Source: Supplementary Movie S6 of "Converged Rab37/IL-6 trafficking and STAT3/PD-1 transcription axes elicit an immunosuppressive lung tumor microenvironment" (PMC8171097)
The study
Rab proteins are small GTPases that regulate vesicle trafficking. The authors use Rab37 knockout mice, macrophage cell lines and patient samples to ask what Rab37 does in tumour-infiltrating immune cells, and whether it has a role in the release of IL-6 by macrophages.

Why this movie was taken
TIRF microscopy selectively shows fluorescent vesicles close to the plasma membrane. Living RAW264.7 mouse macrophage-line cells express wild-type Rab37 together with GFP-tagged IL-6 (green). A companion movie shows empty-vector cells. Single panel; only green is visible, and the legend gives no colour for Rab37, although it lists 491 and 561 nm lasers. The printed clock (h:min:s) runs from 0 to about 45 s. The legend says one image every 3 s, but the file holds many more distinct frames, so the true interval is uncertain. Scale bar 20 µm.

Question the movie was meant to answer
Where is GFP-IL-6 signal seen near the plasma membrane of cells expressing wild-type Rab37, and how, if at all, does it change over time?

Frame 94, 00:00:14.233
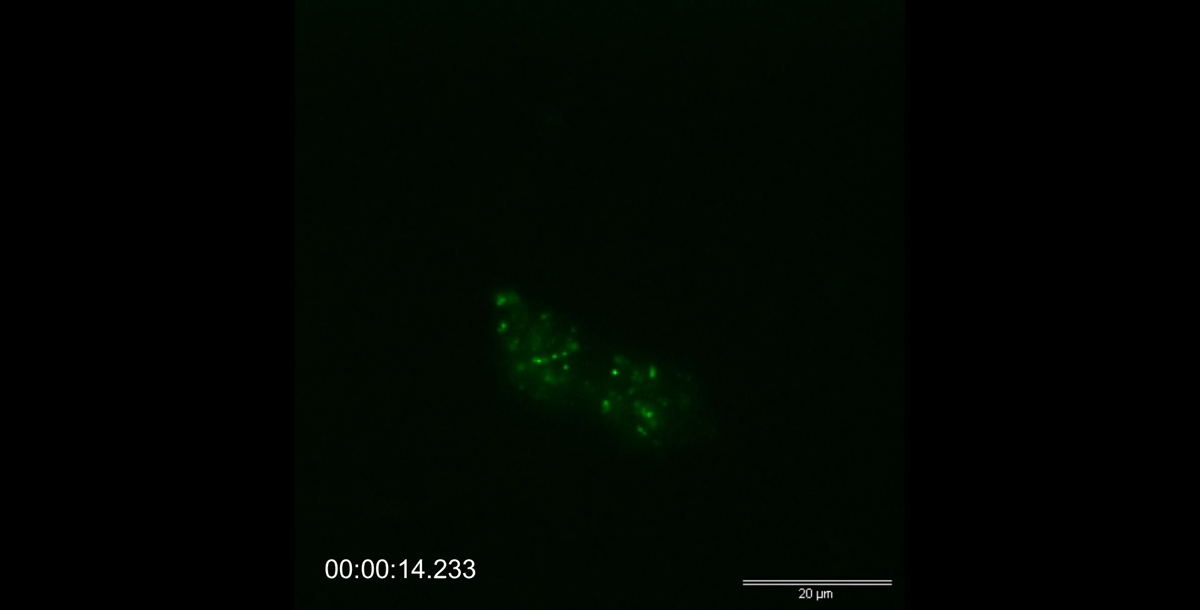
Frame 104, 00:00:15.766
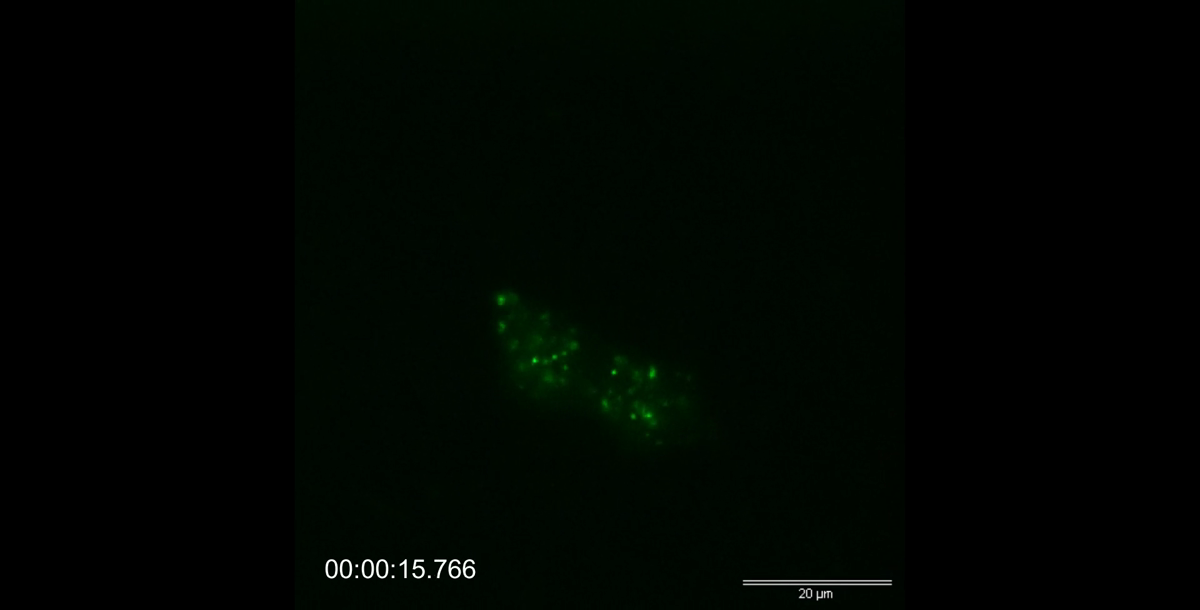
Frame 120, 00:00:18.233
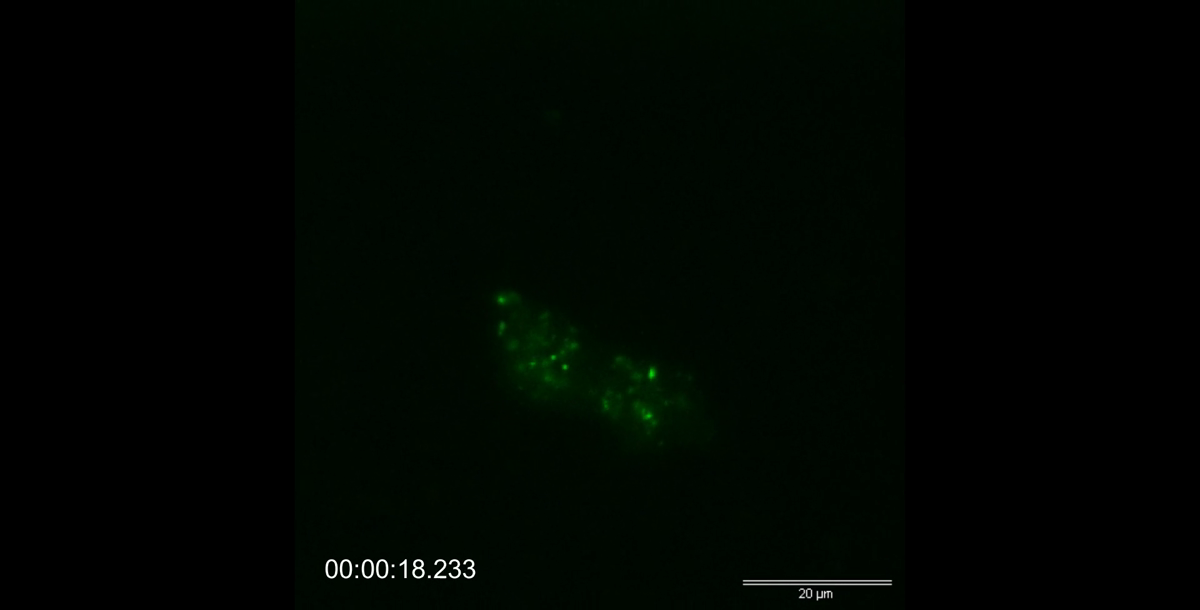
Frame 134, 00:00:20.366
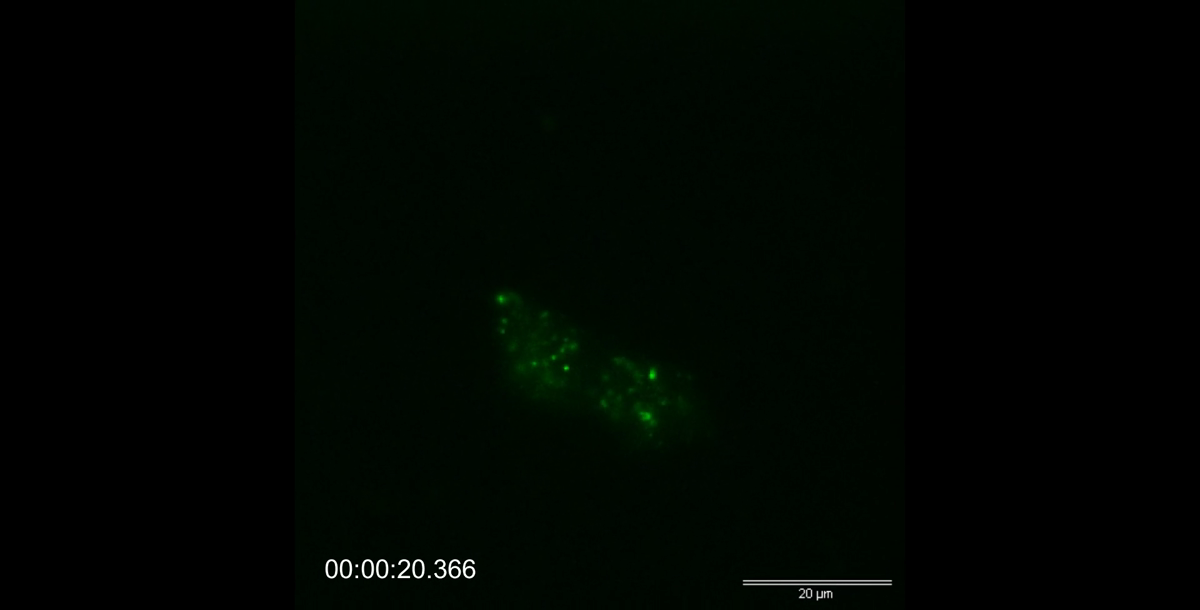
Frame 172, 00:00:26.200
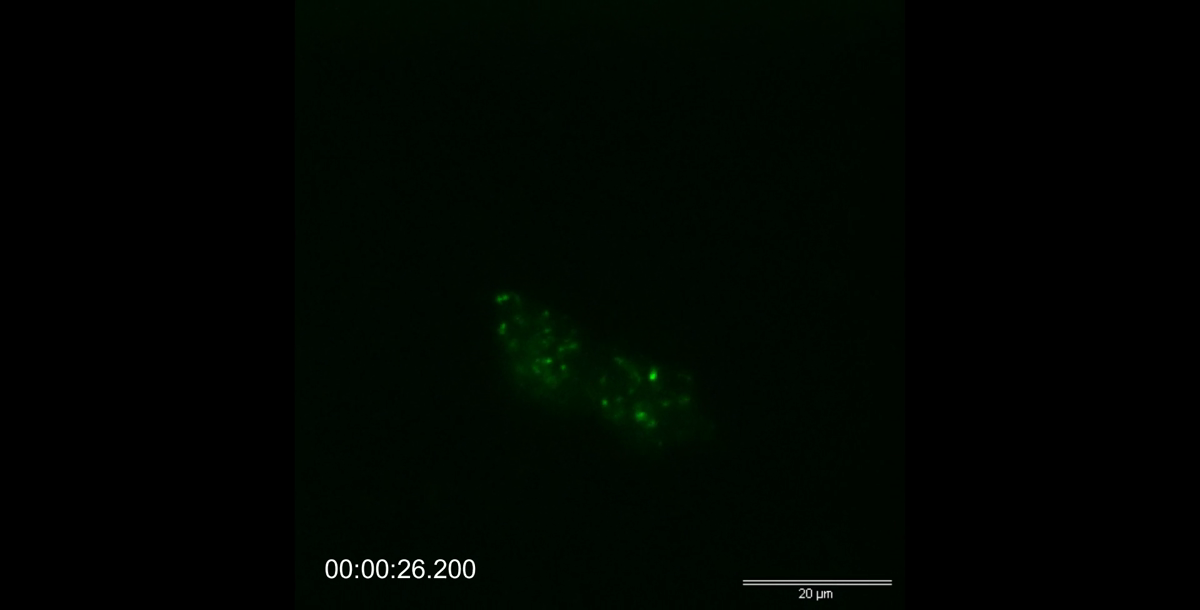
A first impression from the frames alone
One nearly fixed IL-6 compartment brightens for over 20 s while most other puncta weaken. Seen: this carrier is ordinary at the start, dims until about 11 s, brightens in stages (mainly 11-18 s, then up to about 35 s), and is the brightest structure from about 17 s. It moves only about 1 µm in total, as a slow drift. Diffuse signal and many puncta in the first cell fall over the same time, so bleaching or a global illumination change cannot explain it. Inference: it may be a tethered sorting or recycling compartment that collects IL-6, a large compartment settling slowly into the evanescent field, or a lumen being de-acidified. Slow accumulation at a membrane-anchored hub would differ from a model of single vesicles that dock and fuse.

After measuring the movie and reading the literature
One IL-6 spot brightens near cell membrane
In one of two macrophages filmed, one large, nearly stationary spot of fluorescent IL-6 grows about five times brighter over roughly 25 seconds of movie time while most other spots fade; movement towards the glass, turning or joining with a neighbour is the likeliest reason, but the movie cannot separate this from real filling with IL-6.

No test that could prove a mechanism was possible: there is no widefield image, second tag or organelle marker. What follows rests on one carrier in one of two cells.

The spot is real. It dims for 11 s of clock time, then brightens in two stages to become the brightest structure. Its integrated signal goes from 4,600 to 2,900, 9,600 and finally 16,200 at 37 s, before declining to 13,550. A separate aperture measure shows the same course. It drifts about 1 µm. Meanwhile puncta-free signal falls 4-14% in all four zones, and the median of 18 tracked puncta ends at 0.61 of its start, though 5 of 18 end brighter. Bleaching, illumination, splicing and saturation do not explain the rise.

The first description needs three qualifications. The rise dips at 20-23 s and later declines. The object may not be single: a dim second lobe appears as it fades, its long axis shortens during the first stage, and both axes widen at 25-32 s. The time scale is uncertain, because the file holds about 148 distinct images in 45 s, not one every 3 s.

The evanescent field turns small depth changes into large intensity changes. At the stated 100-200 nm, 170-330 nm of approach would give fivefold brightening; this is inference. The nearly constant minor width in the first stage fits, but the changes in shape do not fit a simple approaching vesicle. They ask for a large body that settles or turns, or for a neighbour that joins. I saw no resolved delivery, which does not exclude small ones.

The control gives only partial support. One of 13 long tracks in the empty-vector movie dims, brightens 1.75-fold and dims again while staying put, but none exceeds twofold, against 5 of 18 here. With one field per condition, dependence on Rab37 cannot be judged.

The paper's Figure S2D shows this spot becoming the brightest object, without a label; displacement, not intensity, is plotted. The nearest paper I opened says that chromaffin vesicles entering or leaving the field appear as slowly brightening or dimming spots. What remains new is one macrophage IL-6 carrier with a staged rise and shape change.

I put depth, rotation or joining at about 60% together, slow filling at 17%, exchange of carriers at 12%, de-acidification at 7% and artefact at 4%. Simultaneous widefield imaging would best separate depth change from filling.

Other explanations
(a) Slow accumulation of IL-6 in a tethered sorting or recycling compartment, by small unresolved deliveries: about 17%. For: integrated intensity, amplitude and width all rise in the second stage. Against: no resolved delivery seen by eye in crops and kymographs, which cannot exclude small or deep carriers; dip and late decline.
(b) De-acidification unquenching the GFP: about 7%. For: minor width constant in the first stage. Against: two stages, widening, reversal. pH and the tag's pH sensitivity untested.
(c) Successive different carriers at one place, the first leaving at 6-11 s: about 12%. For: elongation and a dim lobe while the first dims, and x about 0.4 µm off its start at about 12 s. Against: the peak-following track is continuous, though the 5 px search could bridge such an exchange.
(d) Artefact (illumination, focus, bleaching, saturation, splice): about 4%. Background constant at 8, nearby diffuse signal falls, no jumps, little saturation.

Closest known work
Nearest, opened: PMC1876815, chromaffin-cell TIRF, whose movie legend says vesicles may enter or leave the evanescent field, seen as slow increase or decrease of individual spots. Same: slow brightening of single spots. Left as new: only that a large, fixed IL-6 carrier in a macrophage does it in two stages with a shape change (n = 1).
PMC3349663 (opened): infers axial movement of dense-core vesicles from TIRF intensity, d about 226 nm. Same principle; other cell.
PMC2943471 (opened): TIRF tracking of lytic granules in NK cells. Same: immune-cell granules at the membrane. Differs: motion, no brightening spot in the passages read.
PMC11795275 (opened): compound exocytosis in beta cells. Same: vesicles joining. Differs: identified by release flashes, not by a slow rise.
PMC8690922 (opened): same group, CHI3L1/Rab37 TIRF in RAW264.7; signals shift horizontally and vertically. Differs: cargo; no intensity analysis in passages read.
PMC3578815 and PMC4304119 (not opened; search results): TNF trafficking through Golgi or recycling endosomes. PMC2064421, tried from memory as a macrophage IL-6 recycling-endosome paper, was not in the collection, so the most relevant prior work may be unread.

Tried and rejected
Local membrane approach: raw rings rose, but puncta-removed signal fell in all four zones, so not supported. Lateral wobble as driver: correlation not beyond null. Splice or saturation: unimportant. Confocal site test: uninformative. True frame interval from step size: not settled. Donor vesicle for a delivery: none seen by eye and no clear loss in the nearer rings; not a quantitative exclusion. Stronger claim dropped: that the event does not depend on Rab37; one cell pair against one control field, with 5 of 18 versus 0 of 13 tracks above 2-fold, cannot decide it.

